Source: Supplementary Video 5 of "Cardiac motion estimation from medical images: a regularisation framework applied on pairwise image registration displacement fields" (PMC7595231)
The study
The authors develop a computational layer, applied after image registration, that fits a smooth, cyclic model (b-splines of Fourier) to heart motion. They test it on adult human, human fetal and chick embryo ultrasound, and on zebrafish microscopy.

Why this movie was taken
It belongs to the zebrafish test (5 days post fertilisation; transgenic myl7:EGFP, myocardium labelled with green fluorescent protein, shown here in grey). Line-scan focal-modulation microscopy; planes 1 µm apart were synchronised into 4D images at 50 frames/s, and three heartbeats were averaged into one. Red overlay: ventricle geometry. Three panels show the same image: left "Init" (initial model fit), middle "Consistency Correction" (model refitted to the registration fields), right "Manual" (manual segmentation). The number above each panel runs from 1 to 26 and appears to be the frame number. Axis units are not stated. Scale bar 50 µm. Which of the three fish and which viewing plane are not stated.

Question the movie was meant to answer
How do the ventricle outlines from the two computed steps compare with the manual outline over the cardiac cycle?

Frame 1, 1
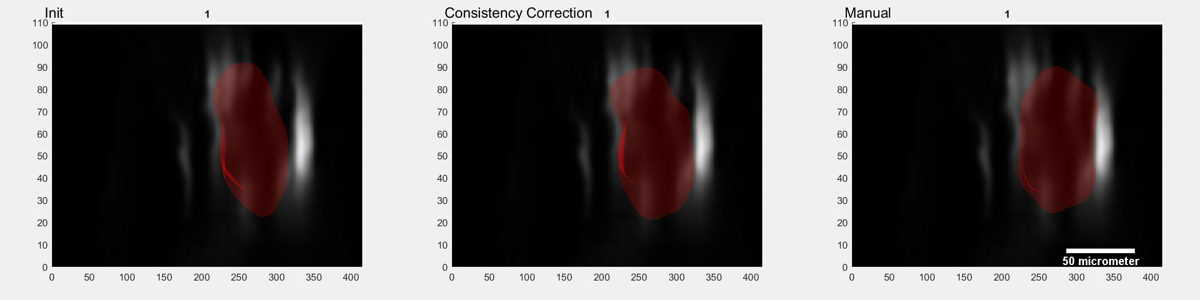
The ventricle of a 5-day-old zebrafish is the pumping chamber of a two-chambered heart. The atrium fills it through the atrioventricular canal, and it ejects into the outflow tract. myl7:EGFP labels cardiomyocytes only, so the muscle wall shines while the blood-filled lumen and unlabelled endocardium stay dark. In each beat, an action potential spreads from cell to cell through gap junctions, calcium enters the cytosol, and sarcomeres shorten; as calcium is cleared, the wall relaxes and the chamber refills. The movie tests whether a smooth, cyclic motion model can follow this deformation.

Here the ventricle is probably already contracting, although its lumen is still open between a strongly labelled outer wall and fainter muscle on the atrial side. A single frame cannot fix the phase, but the companion en-face view of the same heart and beat (Supplementary Video 4) shows, at this number, a ventricle crowded with muscle ridges beside a large atrium. The faint strand beyond the weaker wall lines up with the atrial wall facing the ventricle in that view. The chamber is cut along depth, which blurs the signal lengthwise, so wall thickness cannot be read there.

The manual outline reaches the bright wall; the initial fit stops short, leaving a dark gap and implying a narrower chamber. The corrected fit moves closer to that wall. The outlines are estimates; the labelled muscle is the direct evidence.

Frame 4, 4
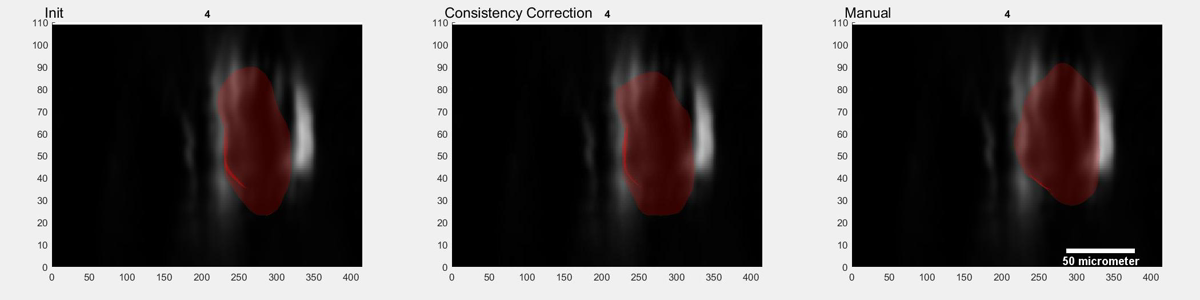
The ventricle is contracting, mainly from its atrial side. Over about 60 ms, if these are consecutive 50 frames/s images, the fainter wall moves roughly 3 µm toward the lumen while the outer wall hardly moves; in the companion en-face view the fitted ventricular outlines lose about 12% of their area. The atrial strand follows by 3 to 4 µm, probably because shortening ventricular muscle draws the junction between the chambers inward while the atrium fills.

The bright wall and much of the strand dim, while the weaker wall gains signal, first along its lower part. EGFP is far too stable to change this fast, so muscle is sliding through the plane: en face, the thick stretch of outer wall shifts about 4 µm along the wall toward the outflow tract. Both walls change earlier below one sharp depth. A step shared by both sides suggests planes there were synchronised about two frames early, rather than muscle contracting sooner.

The manual outline shortens, becomes indented and then rounds up again without matching wall motion, so this is probably tracing variability. Both computed outlines change smoothly, and the corrected one stays closer to the bright wall.

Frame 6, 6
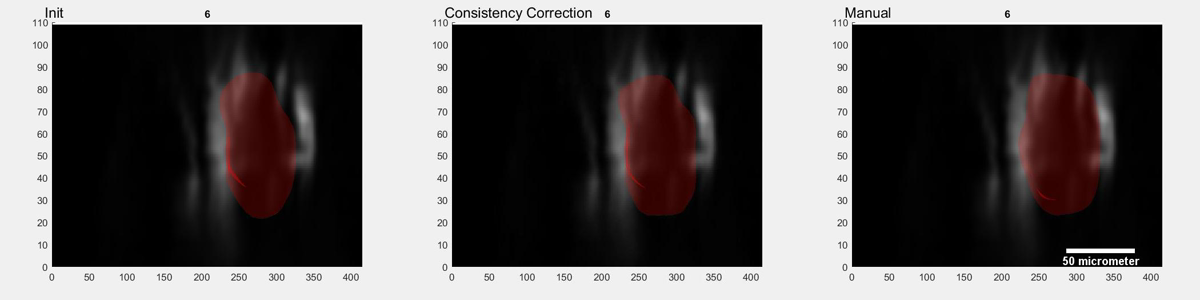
The ventricle is still contracting, although this plane barely shows it: over about 40 ms, if frames are consecutive, its two walls keep nearly the same separation, while the fitted outlines in the companion en-face view lose another 6 to 7%. What changes here is which muscle lies in the plane. The strongly labelled wall dims steadily from its inner side, leaving a thin outer band with a short spur pointing into the lumen. Zebrafish ventricles carry trabeculae, inner muscular ridges, from about 60 hours (PMC5477525), but this spur sits just above the depth where the timing steps. It is probably the last of the inner muscle, already gone from the planes below that run early, rather than a separate ridge. En face, the thick stretch of outer wall has slid a few micrometres farther toward the outflow tract.

The atrial-side wall gains signal, and the atrial strand moves another 1 to 2 µm closer while brightening at its lower end. This fits continued filling of the atrium as the ventricle empties; blood flow itself is not labelled.

The manual outline changes shape again more than the muscle does. Both computed outlines change little, and the corrected one remains broader at its lower end.

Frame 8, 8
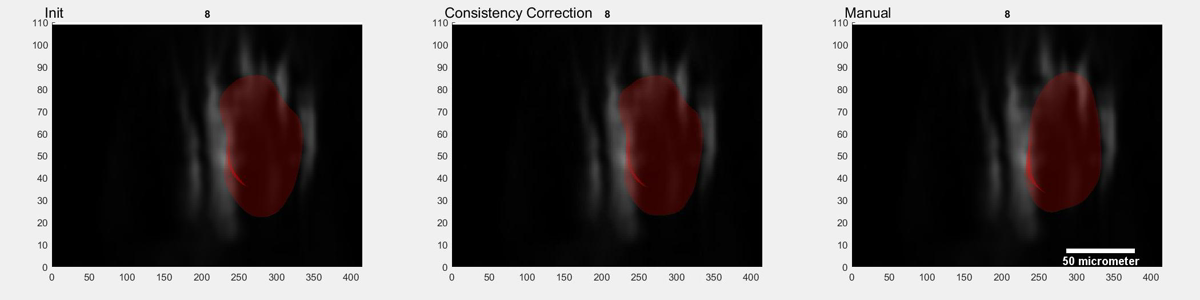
The ventricle is nearing the end of its contraction. Over about 40 ms, if frames are consecutive, the fitted outlines in the companion en-face view shrink only slightly more, and the atrium beside it is large. In this plane the atrial-side wall edges 1 to 2 µm inward, while the inner part of the once-bright wall fades to a thin outer band. That fading makes the lumen look no narrower, but it is not filling: the thick stretch of outer wall has slid about 4 µm farther toward the outflow tract and left the plane.

The spur weakens and then disappears with it. Muscle cannot be dismantled in 40 ms, so sliding explains its loss too. Meanwhile, the atrial strand becomes longer and more continuous, and muscle at the upper end separates into distinct strands, one reaching down along the lumen edge. These may be trabeculae or obliquely cut wall.

That strand exposes a tracing problem: the manual outline now encloses it, while both computed outlines bend inward there. The manual outline also retreats from the upper part of the atrial-side wall. The two computed outlines now nearly coincide, both having expanded toward the fading wall.

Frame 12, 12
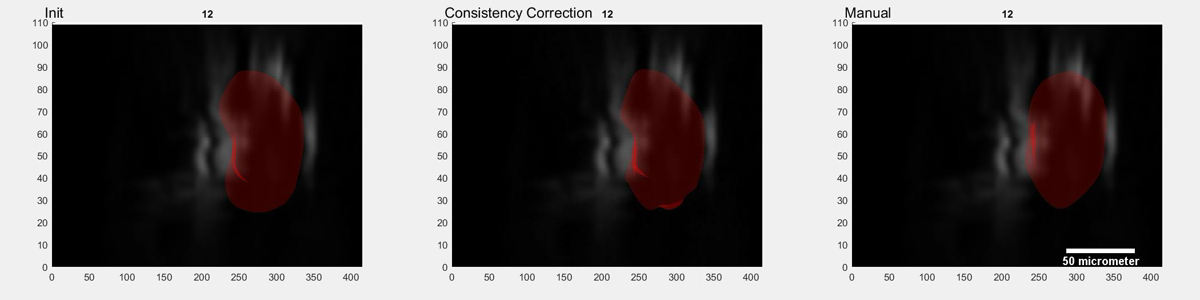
The ventricle is at the end of systole, and atrial contraction is starting to show, first in the lower planes that run early. Over about 80 ms, if frames are consecutive, the ventricle stays small in the companion en-face view beside a still large atrium. At mid-depth the atrial strand shortens, kinks and moves up to 9 µm toward the ventricle, and the neighbouring wall bulges into the lumen: the junction between the chambers at its farthest inward.

In the lower planes the reverse has happened. The strand gives way to faint diffuse signal more than 30 µm farther from the ventricle, and the lower end of the atrial-side wall is replaced by muscle about 20 µm farther out. Atrial muscle shortening and pushing blood into the relaxing ventricle would do this. Because the split follows the sharp timing step, it probably shows two moments of one motion side by side. The outer wall barely moves.

At clock 9 all three outlines nearly coincide, suggesting that this manual tracing was the model's reference; the agreement at clock 8 may therefore reflect closeness to the starting shape. By clock 12 both computed outlines are indented around the bulging wall, and the rounder manual outline covers some of the bulging muscle.

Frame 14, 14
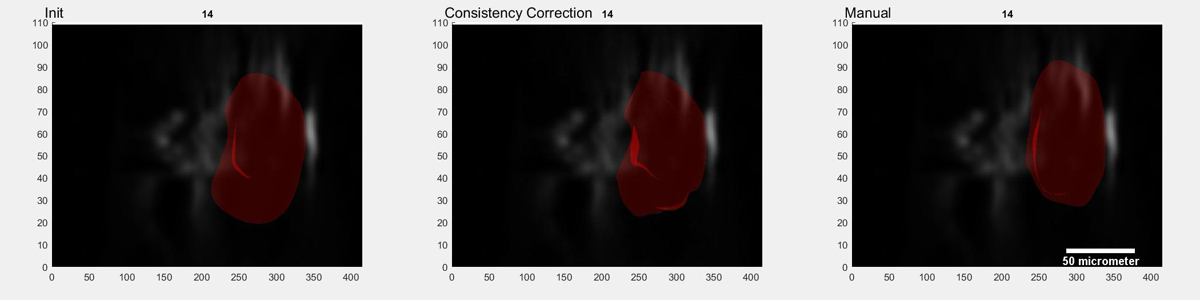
The atrium contracts and the ventricle begins to fill. Over about 40 ms, if frames are consecutive, the kinked atrial strand gives way to a beaded arc of muscle about 30 µm farther from the ventricle at mid-depth, and the ventricle's atrial-side wall moves outward by about 14 µm there. In the companion en-face view the same atrial wall folds away from the ventricle while the fitted ventricular outlines grow by about 9%. In zebrafish larvae atrial contraction is the main driver of ventricular filling (PMC8771564).

The beads are probably crumpled atrial wall, perhaps blurred because a very fast movement was averaged over three beats. The outward signal that appeared before the strand was lost lies mainly in the planes that run early, so no separate muscle is needed to explain it. The bulge leaves the ventricular lumen, and the outer wall brightens without moving inward, as muscle slides back into this plane.

Both computed outlines spread at their lower atrial side, the initial fit more so. The muscle there already lies still farther out, so they are following a widening lumen. The manual outline stays narrower and lags behind; its irregular change and recovery are probably tracing variability.

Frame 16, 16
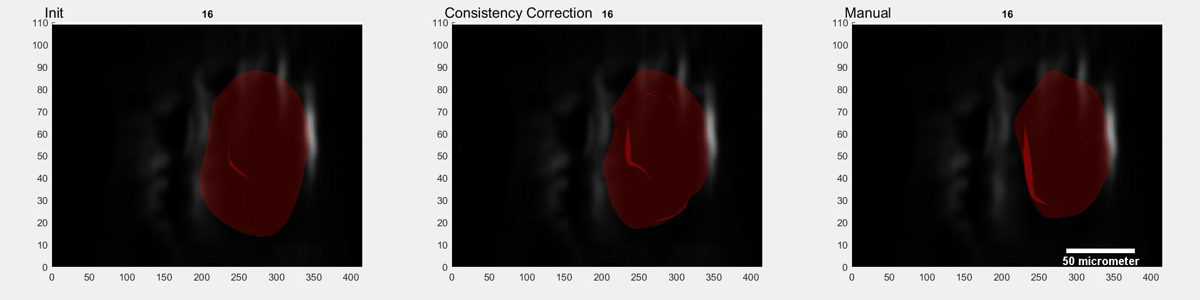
The ventricle is filling fast as atrial contraction finishes. Over about 40 ms, if frames are consecutive, the fitted ventricular outlines in the companion en-face view grow by about a fifth, and the atrium beside it becomes small. In this plane the diffuse muscle on the ventricle's atrial side resolves into a curved band and then straightens: its upper part moves about 17 µm outward to join a middle part that shifts only about 4 µm, having already moved, and a lower segment that stays still. The outer wall stays in place, so the gain is one-sided, as expected of relaxing muscle yielding to inflowing blood on the side facing the atrium.

The atrial arc draws up to 10 µm farther away and breaks into faint patches, the farthest it has been from the ventricle. The dark space between it and the band is probably the unlabelled gap between the chambers, opened as the atrial wall pulled back.

Both computed outlines expand steadily toward the band, the initial fit most. The manual outline waits, then moves outward on its upper atrial side, still short of the band.

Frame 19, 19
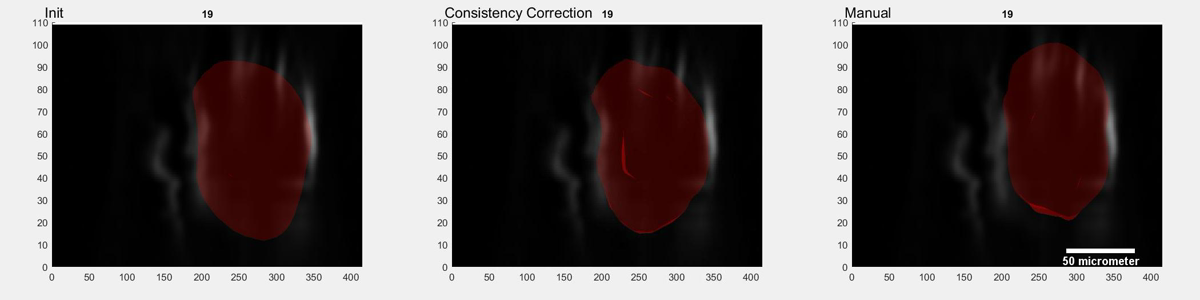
The ventricle reaches its largest size so far and the atrium begins to refill. Over about 60 ms, if frames are consecutive, the atrial-side band and outer wall stay roughly 80 µm apart at mid-depth, so widening has stopped there, while the fitted outlines in the companion en-face view still grow by about 12%: the last blood enters along directions this plane does not show.

The atrial muscle changes more. Its patches join from the lower end upward into one kinked strand, which moves toward the ventricle by about 13 µm in its lower part and up to 9 µm at mid-depth. Crumpled wall pulled smooth as the atrium refills would look like this, and the lower planes again lead. Faint signal also appears inside the lower outer wall. It lies below the depth step, whereas the earlier spur lay above it, so this is not simply the spur returning; it may be the first inner muscle to re-enter the plane.

The manual outline expands first at the upper end, taking in the muscle strands there, then at the lower atrial side. Since the walls barely move, this is mostly tracing catching up. Both computed outlines enlarge gradually and now overlap the atrial-side band, which the manual outline mostly excludes.

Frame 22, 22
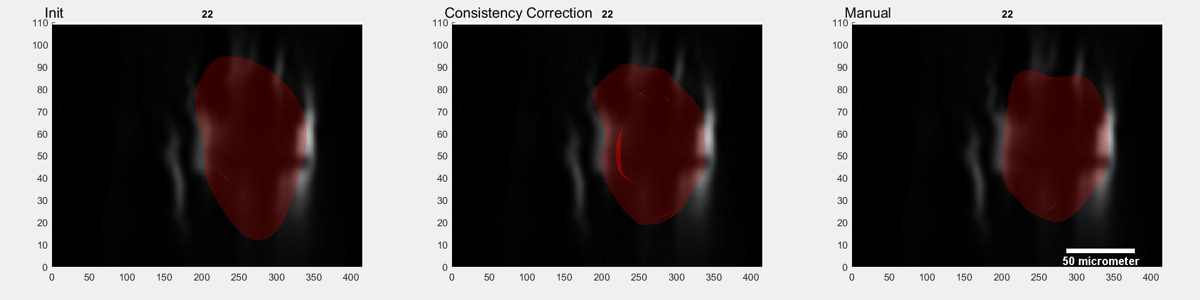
The ventricle is full and starts to contract, with the change showing first in the lower planes that run early. Over about 60 ms, if frames are consecutive, its outer wall grows inward from a thin line into a broad patch, while the fitted outlines in the companion en-face view hold near their largest. The thickening is partly cardiomyocytes shortening, probably, and partly the thick stretch of outer wall sliding back into this plane, as the en-face view shows.

The inner muscle is already broad below the depth step and only beginning to build just above it, leaving a narrow dark gap. The gap is probably a timing mismatch cutting one structure in two, not a space between a ridge and the wall. The atrial-side band gains signal toward the lumen as its lower end fades.

The atrial strand straightens, its upper and middle parts moving roughly 8 to 12 µm toward the ventricle and its lower part about 4 µm. With the ventricle still full, this is mainly the atrial wall unfolding as the atrium refills.

The manual outline loses its upper end although the muscle strands there persist, probably tracing variability. Both computed outlines shrink gradually; the initial fit tapers away from the returning muscle, while the corrected one includes more of it.

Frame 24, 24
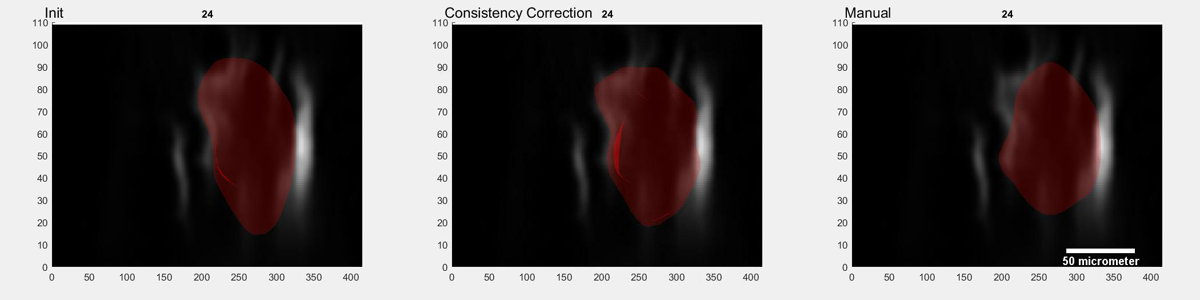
The ventricle is now in early systole and narrowing. Over about 40 ms, if frames are consecutive, the brightest part of the outer wall moves roughly 5 µm inward, its outer edge 2 to 3 µm, and the middle of the atrial-side band about 5 µm. Both sides approaching is what shortening cardiomyocytes would produce, and the fitted outlines in the companion en-face view lose 3 to 4% of their area. Sliding still contributes: en face, the thick stretch of outer wall moves about 5 µm along the wall and back into this plane. The gap in the outer wall closes into one thick, continuous band as the planes above the depth step catch up, while muscle gathers at the upper atrial side.

The atrial strand straightens further and moves about 3 µm toward the ventricle. The atrium is refilling while the ventricle shortens, so the strand may be pushed by its own filling, drawn by the ventricle, or both.

All three outlines retreat with the outer wall. On the upper atrial side they disagree: the computed outlines keep the gathering muscle, and the manual one cuts inside it.

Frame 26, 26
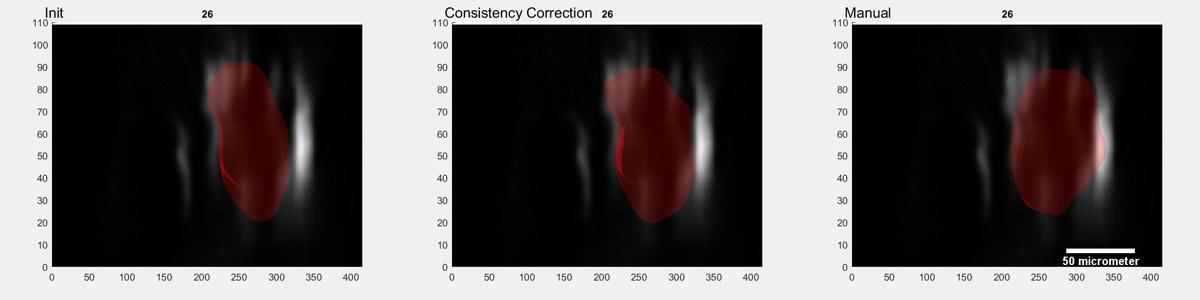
The ventricle keeps contracting, now from the atrial side alone in this plane. Over about 40 ms, if frames are consecutive, the upper atrial-side muscle moves roughly 6 µm inward and gathers into brighter parallel strands, while the outer wall stays put apart from its upper end. In the companion en-face view the fitted outlines lose about 11%, so this is systole, although ejection itself is not shown. Shortening cardiomyocytes could pull a freer wall toward a steadier one; muscle turning through the plane would also brighten it.

The atrial strand dims slightly and moves about 4 µm, the same distance as the ventricular wall beside it at mid-depth. The two therefore travel together, as expected if the contracting ventricle draws the junction between the chambers inward, though atrial filling could push the same way.

This last frame leads smoothly into the clock 1 arrangement, as expected if the series closes one beat. At 50 frames/s, 26 frames last 0.52 s, about 115 beats per minute.

The manual outline loses its atrial-side corner and bulges onto the unmoving outer wall. The initial fit withdraws from that wall, exaggerating narrowing there; the corrected fit stays closer.

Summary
The ventricle fills from the atrium and ejects when electrically coupled cardiomyocytes shorten together; calcium removal lets the wall relax. myl7:EGFP shows muscle only, so filling and ejection must be inferred from wall motion.

The series closes one beat, and the companion en-face view of the same heart (Supplementary Video 4) fixes its phases. From clocks 1 to 8 the ventricle contracts while the atrium fills, and it stays small to about clock 12: the atrial-side wall moves inward and finally bulges, while the outer wall thins because its thick part slides out of the plane. At clocks 13 to 16 the atrium contracts; its wall snaps back about 40 µm from the ventricle, and the ventricle's atrial-side wall moves outward as blood enters. The ventricle is largest around clocks 18 to 23, its walls about 80 µm apart here, while the atrium starts refilling. Contraction begins again at clocks 22 to 23 and runs into clock 1. Planes in the lower part of the depth range run about two frames ahead of the rest, with a sharp step shared by atrium and ventricle. That is probably imperfect synchronisation, and it splits several structures in two.

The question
Partly. All three outlines follow the ventricle's general position and coincide at clock 9, probably the reference tracing. Measured as area overlap (Dice, 1 being identical), the initial fit averages 0.87 against the manual outline and the corrected fit 0.89; correction is closer in most frames, a small gain. It shows at clocks 1 and 26, when the corrected fit reaches nearer the bright outer wall, and at clock 22, when the initial fit extends too far below. A frozen copy of the clock 9 outline also averages 0.88: it does as well or better during much of systole but falls to 0.75 to 0.8 at clocks 18 to 21, where both fits stay near 0.85 to 0.9. Tracking therefore earns its value mainly in the filled phase. The manual outline is no perfect standard. Its area jumps about three times as much from frame to frame as the computed ones, and at clocks 14 to 16 it lags the filling wall that both computed outlines follow. This is one plane of one fish.

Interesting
First, the ventricle's narrowing is lopsided: at mid-depth the atrial-side wall travels about 19 µm and the outer edge of the outer wall about 4 µm. The outer wall may be tethered, or the contracting ventricle may draw the junction with the atrium inward. I am confident of the asymmetry in this plane, not its cause. Tracking individual cardiomyocyte nuclei in 3D would separate shortening from rotation.

Second, the inner part of the outer wall fades by clock 8 and returns by clock 22. En face, the thick stretch of that wall slides about 12 µm along the wall toward the outflow tract and later slides back, so muscle leaves and re-enters the plane each beat. I am fairly confident of this. The spur and the dark gap fall at the timing step and need not be a trabecula; re-synchronising the planes would test that.

Third, the atrial wall creeps toward the ventricle for most of the beat and then snaps back, most of it within about 60 ms. Its identity is clear from the en-face view, and the timing fits slow filling followed by quick atrial contraction. Whether the ventricle pulls it inward or atrial filling pushes it is unknown; an atrial-specific calcium reporter, with ventricular contraction briefly arrested, would separate the two.

